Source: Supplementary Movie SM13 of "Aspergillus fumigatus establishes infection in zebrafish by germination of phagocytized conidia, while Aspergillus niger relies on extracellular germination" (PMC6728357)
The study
The authors inject spores (conidia) of the fungi Aspergillus fumigatus or A. niger into the hindbrain ventricle of zebrafish embryos and compare infection, host immune cells and survival, using wild-type fungi and mutants lacking the cell wall sugar galactofuranose.

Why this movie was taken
It is one of four parallel movies (wild type and mutant of each species) following the fungus in pu.1 morphant embryos, in which morpholino knockdown blocks development of macrophages and neutrophils. Here the fungus is the A. fumigatus ∆glfA mutant, which lacks the enzyme UDP-galactopyranose mutase; about 150 conidia were injected at about 28–30 h post fertilization. Red is a fluorescent protein made by the fungus (mCherry in the text, dsRed in the strain table), overlaid on grey bright field. Single panel, confocal time-lapse, 20x objective. The printed clock (h:min) runs from 04:00 to 20:00 post infection; 121 frames, so about 8 min apart. No scale bar. White arrows appear in the last frame; their meaning is not explained.

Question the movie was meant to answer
Without these immune cells, do the mutant conidia germinate in the embryo, when, and how fast do any hyphae grow?

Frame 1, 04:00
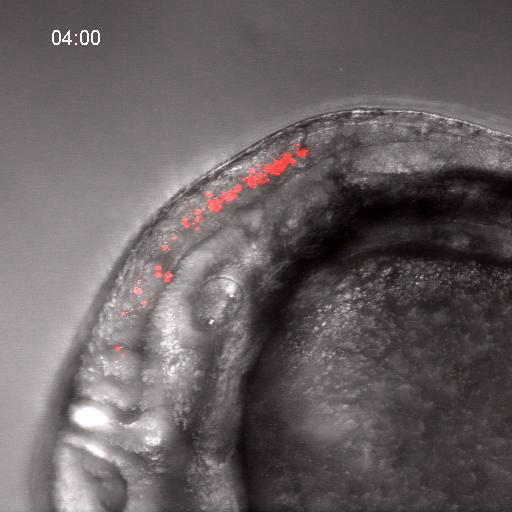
The fungus is sitting in the fluid-filled hindbrain ventricle as compact spores and has not yet visibly begun polarised growth. Its fluorescent protein marks rounded spots, single and in clumps, strung along the ventricle above the otic vesicle, the ear rudiment with its two otoliths. Most lie toward the rear of the hindbrain, thinning out toward the midbrain, and none bears a germ tube. The clumps could be conidia that settled together or stuck to one another. Some may already be swelling, but that can't be judged here.

To germinate, a conidium takes up water, restarts metabolism, swells evenly, then directs wall synthesis to one site and pushes out a germ tube that extends at its tip as a hypha. In other zebrafish work, macrophages engulf conidia and can hold back germination, while neutrophils mainly attack hyphae. The pu.1 morpholino should remove both, although immune cells are unlabelled here, so the frame can't confirm it. Without UDP-galactopyranose mutase, the fungus cannot make UDP-galactofuranose, the donor for galactofuranose in its wall. The movie therefore tests whether the altered wall still supports germination and tip growth in living tissue, largely free of phagocyte control. At 4 h, the embryo's brain and ear look intact.

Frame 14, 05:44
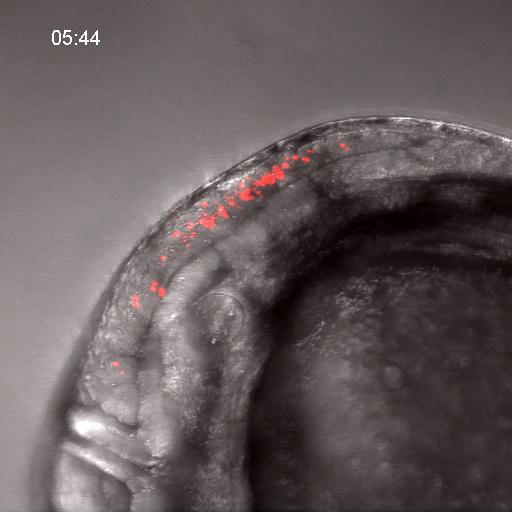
The fungus still shows no polarised growth: nearly six hours after injection, the labelled conidia remain rounded spots, none bears a persistent germ tube, and the total labelled area is unchanged since 04:00. At zebrafish temperatures *A. fumigatus* germinates more slowly than at its 37 °C optimum, so this delay alone doesn't implicate the missing galactofuranose. The spores may be building up metabolism, but any swelling is too small to see here.

The conidia have instead spread along the hindbrain. Single spots leave the rear end of the dense row and pass its original limit toward the spinal cord, while the row itself loosens. Conidia can't move themselves, yet the leading ones need most of an hour to cover about half an ear's width. Cerebrospinal fluid in the central canal of embryos this age streams at micrometres per second (PMC6989091), so free drift in such a flow should be far faster. Spores that stick and slip along the wall, or ride on a slowly crawling cell, fit the pace better; both are guesses.

The head and ear shift slightly toward the head end with nearby spores, so part of the movement is the host's own growth or settling. Its tissue shows no obvious damage.

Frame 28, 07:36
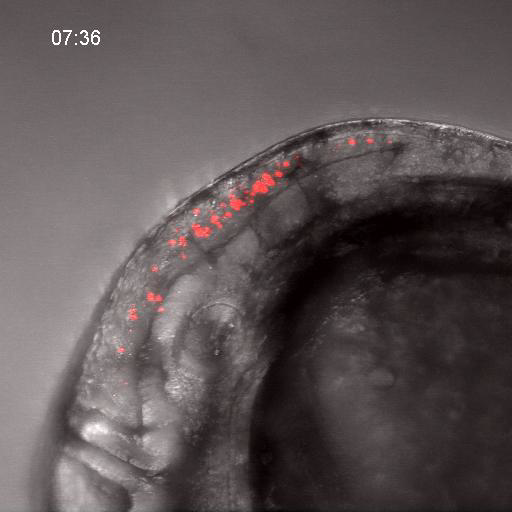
The mutant fungus is still in its pre-germination phase at 7.6 h: no labelled conidium has formed a lasting germ tube, and isolated spores do not measurably enlarge, so any isotropic swelling is below what this view resolves.

The rear conidia keep travelling. The leading pair advances toward the spinal cord and slows after about 06:24; a second spore leaves the end of the row soon after 06:00, follows the same track and slows from about 06:50. Near the midbrain, one spore drifts headward with the embryo until about 07:04, then reverses and moves rearward quickly and without pause, while its neighbour just ahead keeps drifting headward. Host growth can't explain such opposite paths in adjacent spores, and all these runs share a pace of roughly an ear's width in an hour or so. A crawling cell carrying the spore would do this, and some phagocytes could survive the knockdown, but a local eddy of ventricular fluid or a spore rolling along the wall is also possible; no carrier is labelled.

The ear and main row share a slow headward shift, probably from growth and straightening. Dark patches have spread under the dorsal skin, probably melanophores, a sign that the host is still developing.

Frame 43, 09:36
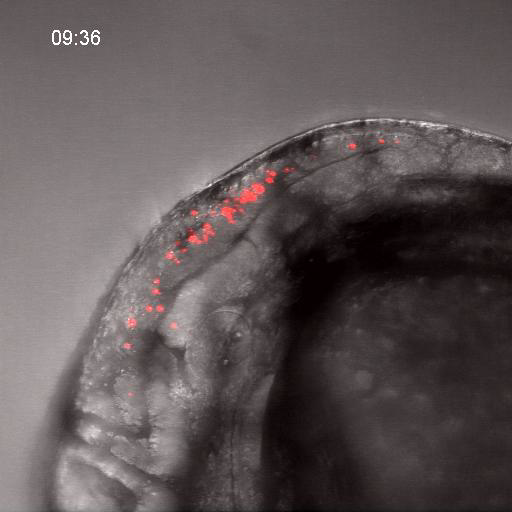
The ∆*glfA* conidia have still not broken symmetry. At 9.6 h they remain rounded, no spot lengthens steadily from one side as a germ tube would, and the total labelled area is still at its starting value.

The long runs are ending. The spore that had reversed near the midbrain stops moving rearward by about 08:10, just ahead of the group beside the ear, and then drifts headward with it. The second spore toward the spinal cord reaches its rearmost point at about 08:20 and then turns headward too; the two farther ones only edge on, the fainter peaking near 08:40. Meanwhile a small, faint spore leaves the end of the row at about 08:45 and sets out along the same track. Spores that lodge and then move with the tissue have probably stuck to a wall or been left by whatever carried them.

One conidium gradually leaves the group beside the ear and by about 08:56 lies over the adjacent brain wall, while its former neighbours keep drifting headward. It may have settled along the ventricular surface, entered tissue or been carried by a cell; depth cannot be told in this view.

The hindbrain wall and ear change outline together, probably through growth and tilting of the embryo. The host shows no obvious tissue destruction.

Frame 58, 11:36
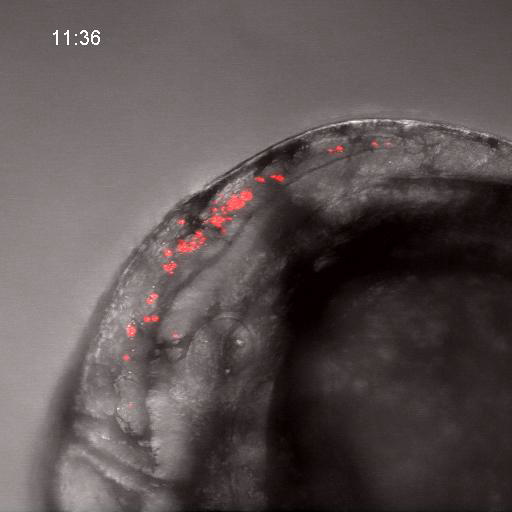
The ∆*glfA* fungus is still not committed to polarised growth at 11.6 h; spores are rearranging rather than elongating. The small, faint spore that left the row travels on toward the spinal cord and reaches the single conidium ahead of it at about 10:08. From 10:16 the two together look two-lobed, so this shape comes from an arriving spore, not a germ tube. At the rear of the dense row, one conidium moves abruptly away from its neighbour between about 10:40 and 10:56 and comes to lie beside another. By 11:36 the pair looks like one elongated body, but its history again points to two touching spores.

By about 11:00 all the spores toward the spinal cord have stopped moving rearward and shift headward with the main row, probably because they have lodged and are moving with the growing or straightening embryo. The conidium over the brain wall likewise moves with the ear but dims, which could be a change of depth or reporter loss. The hindbrain shows no obvious destruction.

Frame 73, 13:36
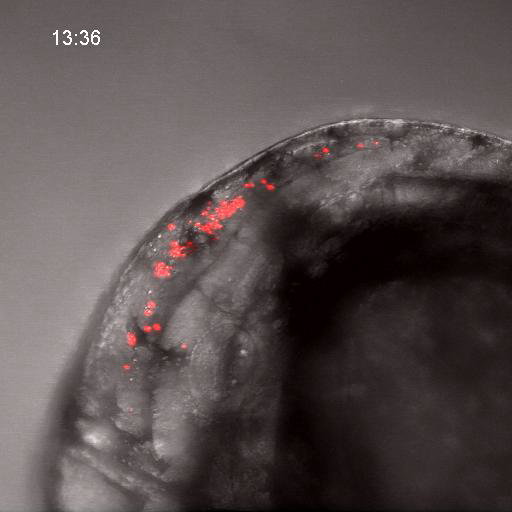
The ∆*glfA* conidia still show no convincing germ tube at 13.6 h, and this interval brings aggregation and perhaps the first growth. Two small groups at the front of the dense row draw together from about 12:00 and by about 12:40 form one clump that persists and rounds up. The group just behind also becomes more compact. Wall adhesion, ventricular narrowing or a host cell gathering spores could cause this, though tilt could exaggerate it. Loss of galactofuranose makes *A. fumigatus* stickier to surfaces (PMC7712326), but clumps in the parallel wild-type movie also tighten over these hours, so the missing sugar is probably not required.

The fungus's labelled area, steady until about 11:00, begins to creep up and ends roughly 10% larger although clumping should shrink it. Swelling spores or rising reporter synthesis would both do this, and either suggests waking metabolism.

The rear pair turns obliquely and resolves into two round bodies. The two spores toward the spinal cord also stay distinct, one larger and one smaller, without lengthening. The conidium over the brain wall becomes sharper again, so its dimming was probably a depth change, not lasting reporter loss.

The embryo continues its headward shift, with no clear tissue damage.

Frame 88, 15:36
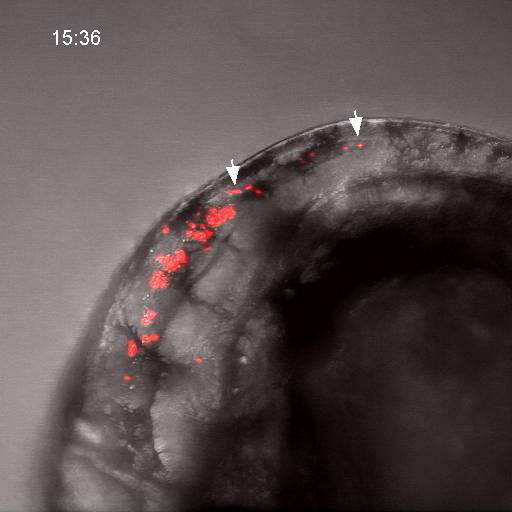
The ∆*glfA* fungus is now growing, and one body may be starting polarised growth. Its labelled area rises by about a quarter in these two hours, although most conidia keep aggregating: by about 14:40 the loose middle group has tightened into a compact clump, and gaps separate the clumps. Compaction alone would shrink that area, so swelling spores, short tubes hidden in the clumps or more reporter must be adding to it. One forward clump also gains a pointed headward corner by 15:36.

Just behind the main clumps, the foremost of three spots at the rear of the row becomes a thin, tapered streak, only slightly longer than at 13:36. A short germ tube would look like this, with wall delivery confined to one pole, but touching spores turning into line remain possible; further extension would decide. The authors' arrow marks it from about 13:44, and a second, present from 15:12, marks conidia toward the spinal cord that still look round to me.

Any visible germination is asynchronous and comes late despite the intended loss of phagocytes. The conidium over the brain wall moves farther from the ventricular row, perhaps partly through tilt or reshaping of the hindbrain, which shows no obvious destruction.

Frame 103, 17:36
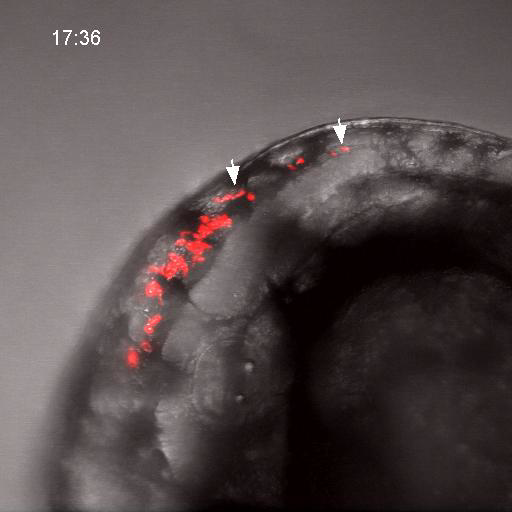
The ∆*glfA* fungus has now very probably begun polarised tip growth, so wall galactofuranose is not strictly required for germination here. The arrowed body becomes one thin, connected streak through successive frames. Its visible length roughly doubles, but mostly because it joins the neighbouring spot at about 16:00; measured against the spores behind it, its tapered headward end gains only about one spore width in two hours, a slow tip.

Germination is no longer confined to one body. One forward clump sends out a blunt headward process that lengthens through about 17:12. From about 16:32 the large clumps develop pointed, spiky margins and fill the gaps between them, and a short projection hangs from the foremost large clump by 17:36. Many short germ tubes would do this, although packing and tilt could contribute; the labelled area grows by about another 30%, which packing can't explain. Between the two arrows, the fainter of two neighbouring spores stretches from about 17:10 into a short oblique streak, and the arrowed conidium toward the spinal cord looks slightly elongated.

The brain-wall conidium fades by 17:20 and then disappears, as does the foremost spore, while the front clump blurs; a depth change is likelier than killing. The hindbrain still shows no obvious invasion or destruction.

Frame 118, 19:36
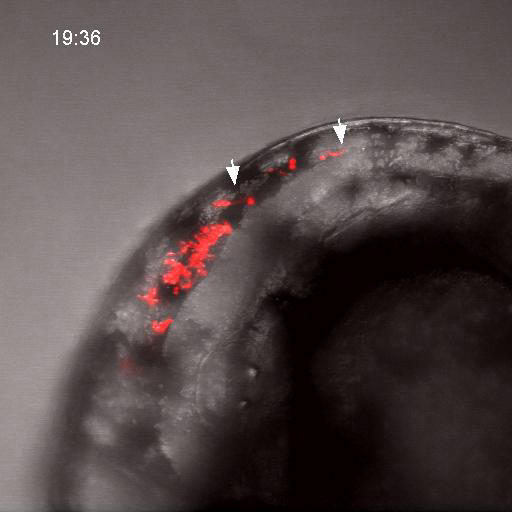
The ∆*glfA* fungus is making short, slender outgrowths from several bodies rather than long hyphae. The clearest lies between the two arrows, where the fainter of two neighbouring spores, already a short streak, draws out headward into a thin, faint thread. It nearly doubles in length over the interval and reaches about three spore widths by 19:36. Its steady extension fits a germ tube better than touching spores do. The round, brighter conidium beside it stays separate at first, then lengthens and turns two-lobed from about 19:12, perhaps a second germ tube.

The arrowed conidium toward the spinal cord closes the gap to its neighbour by about 18:00, and the pair forms one continuous streak that then lengthens modestly. The first arrowed body gains little overall length; its middle narrows to a thread joining an elongated body to a round one, so growth has slowed, or part of the tube has left focus or lies under the dark pigment there. The clumps stay ragged, the small one just ahead of the main mass turns from round to spiky by about 19:28, and no branching filament emerges.

The foremost spores fade as nearby hindbrain and ear outlines blur, making a depth change likely. The brain tissue also looks grainier; early deterioration is possible, but no hypha visibly invades it.

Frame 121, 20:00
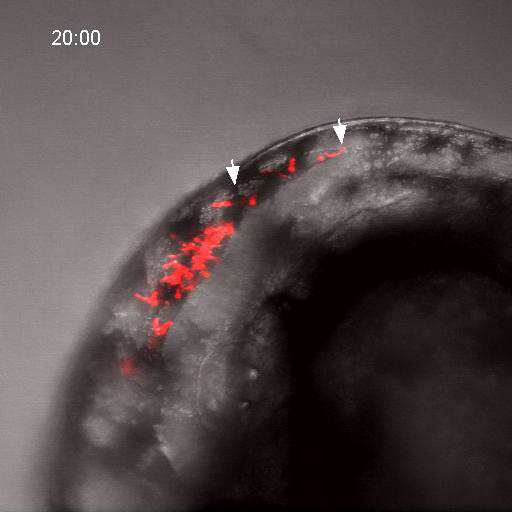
The ∆*glfA* fungus ends the movie still extending short germ tubes. Two small clumps ahead of the main mass show it best. From the rear one, a pointed process lengthens frame by frame away from the ventricular row, by about a spore width in these 24 minutes. In the foremost one, a club-shaped body gains a second arm, leaving a forked outline by 20:00. Steady extension from one end, with the base in place, fits secretion of new membrane and wall at a tip better than spores rearranging. The thin thread between the arrows lengthens a little further, its brighter neighbour becomes a short rod of beads, and the rear arrowed streak stays continuous and gently curved. The first arrowed body barely changes.

The foremost spore brightens again and a blurred body appears behind it, supporting depth change over killing as the cause of its fading; part of the new detail in the forward clumps could come from the same return of focus.

Convincing tubes thus appear only in the last hours, and none is long or branching by 20 h. In the parallel wild-type movie, filaments many spore widths long already cross the ventricle at this time, so slow extension fits the loss of galactofuranose, though each strain is seen in one embryo. The hindbrain shows no clear invasion.

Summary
The ∆*glfA* fungus must turn a dormant conidium into a growing hypha: the spore takes up water, restarts metabolism, swells, then directs wall and membrane secretion to one site. The pu.1 knockdown should remove the phagocytes that normally interfere, although this movie cannot verify their absence. From 04:00 to about 13:36 the conidia stayed rounded along the hindbrain ventricle. Several travelled slowly rearward one after another, then stopped and shifted headward with the embryo. From about 12:00 neighbouring groups drew together, and the clumps had compacted by 14:40. The fungus's labelled area stayed flat until about 11:00, rose clearly from about 13:20 and had doubled by the end. One body tapered by 15:36 and was very probably a germ tube by 17:36, though most of its apparent lengthening came from joining a neighbour. From 16:32 the clumps became spiky, from about 17:10 a faint spore between the arrows drew out into a thread, and by 20:00 two small forward clumps bore a pointed process and a forked outline. No long, branching hypha or clear tissue invasion appeared, although late blur limits the view of the brain.

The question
The movie answers partly. Some ∆*glfA* conidia very probably germinate in the pu.1 morphant, so galactofuranose is not strictly required. Growth begins at about 13:20–15:30, the first tube candidate appears at 15:36, and the best tubes come from about 17:00 to 20:00. Growth is slow: the first body gains about one spore width in two hours, and the thread reaches roughly three spore widths by 19:36. In the parallel wild-type movie the labelled area starts rising at about the same time (the authors' first arrow appears at 13:20 there, 13:44 here), thin filaments show by about 16:40, and by 20:00 filaments cross the ventricle and the area has risen about fourfold, against twofold here. The mutant thus seems to wake on a similar schedule but extend more slowly. One embryo per strain, different views, late loss of focus and no scale bar prevent an absolute rate, a germinated fraction or firm proof.

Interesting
First, the mutant seems to fall behind in tube extension rather than in waking. The wall may be weaker or less able to support tip growth; in culture, galactofuranose loss in *A. fumigatus* gives a mild growth defect (PMC7712326). I am fairly sure of the difference between these two movies, not of its cause. Measure tube length over time in many embryos, with a complemented strain.

Second, single conidia make steady runs of about an ear's width in an hour or so, one of them against the drift of its neighbour. Cerebrospinal fluid in the central canal moves at micrometres per second (PMC6989091), so free drift in such a flow is unlikely; a crawling carrier, perhaps a phagocyte that escaped knockdown, or spores slipping along a wall fits better. The movement is clear; the mechanism is a guess. Track inert beads alongside conidia, with host cells labelled.

Third, conidia aggregate before clear germination. In the companion movie with labelled macrophages, ∆*glfA* spores gather among them by 8–10 h, so host cells can accompany clumping, but wild-type clumps also tighten in their morphant. Adhesion, residual phagocytes or ventricular narrowing remain possible. Compare strains and beads in embryos with labelled phagocytes.

